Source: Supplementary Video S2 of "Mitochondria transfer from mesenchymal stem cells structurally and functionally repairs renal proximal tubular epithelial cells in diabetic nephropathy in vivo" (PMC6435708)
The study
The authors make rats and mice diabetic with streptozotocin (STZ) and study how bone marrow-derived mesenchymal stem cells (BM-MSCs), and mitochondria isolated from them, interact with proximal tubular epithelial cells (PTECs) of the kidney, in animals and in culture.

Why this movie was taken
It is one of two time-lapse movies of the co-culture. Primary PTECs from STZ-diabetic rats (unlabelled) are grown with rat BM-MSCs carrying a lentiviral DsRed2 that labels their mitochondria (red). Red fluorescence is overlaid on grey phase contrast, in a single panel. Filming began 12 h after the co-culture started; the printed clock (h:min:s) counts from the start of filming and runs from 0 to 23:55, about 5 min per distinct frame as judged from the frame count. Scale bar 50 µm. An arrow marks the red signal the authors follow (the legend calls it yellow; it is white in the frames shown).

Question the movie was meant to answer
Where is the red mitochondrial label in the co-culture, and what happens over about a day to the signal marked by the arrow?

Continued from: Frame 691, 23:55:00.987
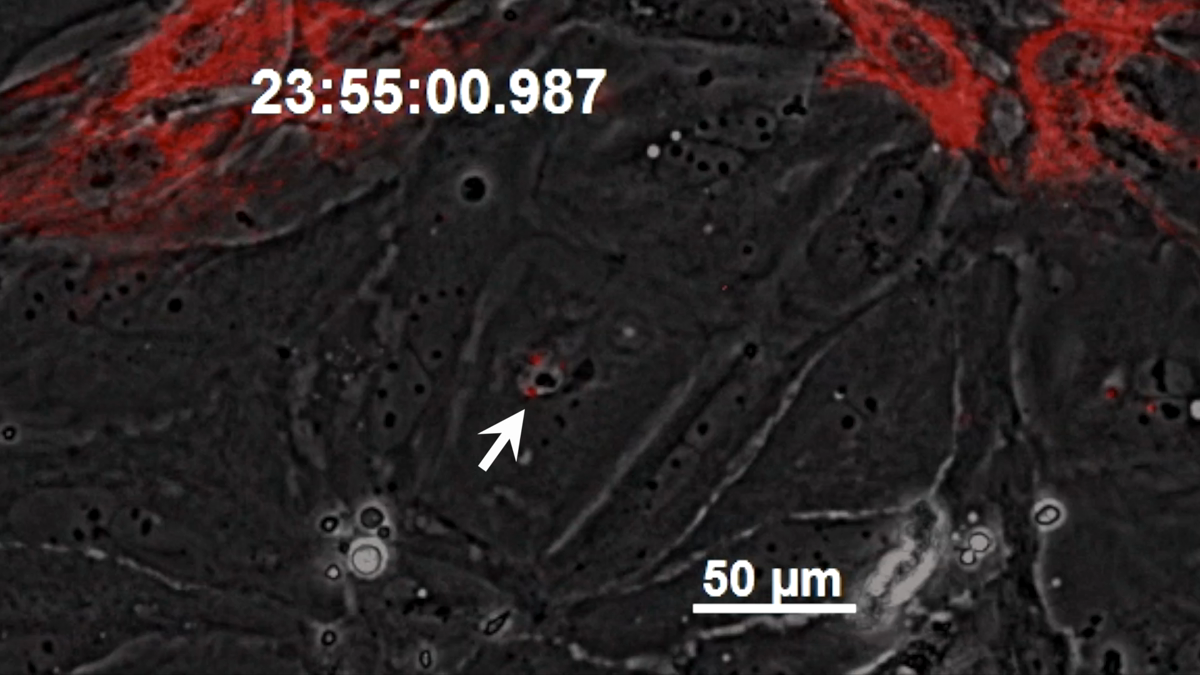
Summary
Mesenchymal stem cells crawl over a sheet of diabetic tubule cells, carrying DsRed2-labelled mitochondria with them and repeatedly sending labelled processes onto their neighbours. They withdrew most of these, as at 4:10, 9:35 and 20:05. One was not recovered: by 7:00 a stretched process held a labelled body at its far end, and by 8:45 its remnant no longer visibly reached the stem cell. This piece can be followed without a break to 23:55. It became a compact dot by about 13:00, and from about 20:30 it lay close to the nuclei of an unlabelled binucleate cell and moved with them. Two stem cells overlapped each other from about 11:30.

In another tubule cell, a few compact labelled bodies were already present at 0:00. They stayed with that cell while its neighbours shifted, parted to 15–17 µm between 16:20 and 17:35, closed from about 20:40 to 7 µm by 21:40, and ended around a granular inclusion beside a dark vacuole. Intracellular transport probably moved them.

Another unlabelled cell contracted by 20:30, fragmented from 22:10 and lost its arm by 23:25, probably through apoptosis.

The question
Largely answered for place and persistence, not for function. Nearly all the label lies in networks around stem cell nuclei; a little lies as isolated spots in or on tubule cells. The arrowed signal persists for about 24 h (0:00, 7:55, 16:20, 22:10, 23:55), though the arrow itself is absent between about 3:15 and 20:35; the bodies stay traceable in between. They move, separate and regroup without forming a network. Their summed signal falls by about a fifth while stem cell brightness holds, so slow bleaching or loss is possible. The signal predates this movie, but the companion movie, which ends on the same field, traces it to beads left when a process between two stem cells broke. Two labels in this field therefore came from stem cell processes left behind. Movement with the host makes an internal location likely, but entry itself was not resolved. I favour an endolysosomal cluster; donated mitochondria remain possible, and persistent fluorescence does not show mitochondrial function. Isolated mitochondria added to tubule cells in another movie of the study also look like compact spots, so shape alone cannot decide. An overlay without z-sections or organelle markers cannot settle this.

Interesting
First, label passes from stem cells by breakage of a stretched process, then probable uptake of the piece, in both cases that could be traced, and no lasting bridge to a tubule cell was seen. This resembles mitochondria left on retraction fibres by other migrating cells (PMC10718147). Confidence is high that the pieces were left behind, moderate for uptake. Test it with faster confocal z-stacks, a stem cell membrane dye and uptake inhibitors.

Second, the arrowed label gathers around an inclusion, suggesting that the host sequesters acquired material instead of merging it with its own network. Red proteins can persist in lysosomes (PMC9385206), so survival of the signal is no argument against this. Confidence is moderate for the association, low for degradation. LAMP1 and TOM20 staining, a pH-sensitive mitochondrial reporter and electron microscopy would help.

Third, a cell without visible label contracted about 90 minutes before fragmenting, possibly showing apoptosis in a stressed sheet. Confidence is moderate for death, low for diabetes as its cause. Caspase and membrane-integrity reporters, compared across non-diabetic cells and cultures with or without stem cells, would test this and whether label predicts survival.

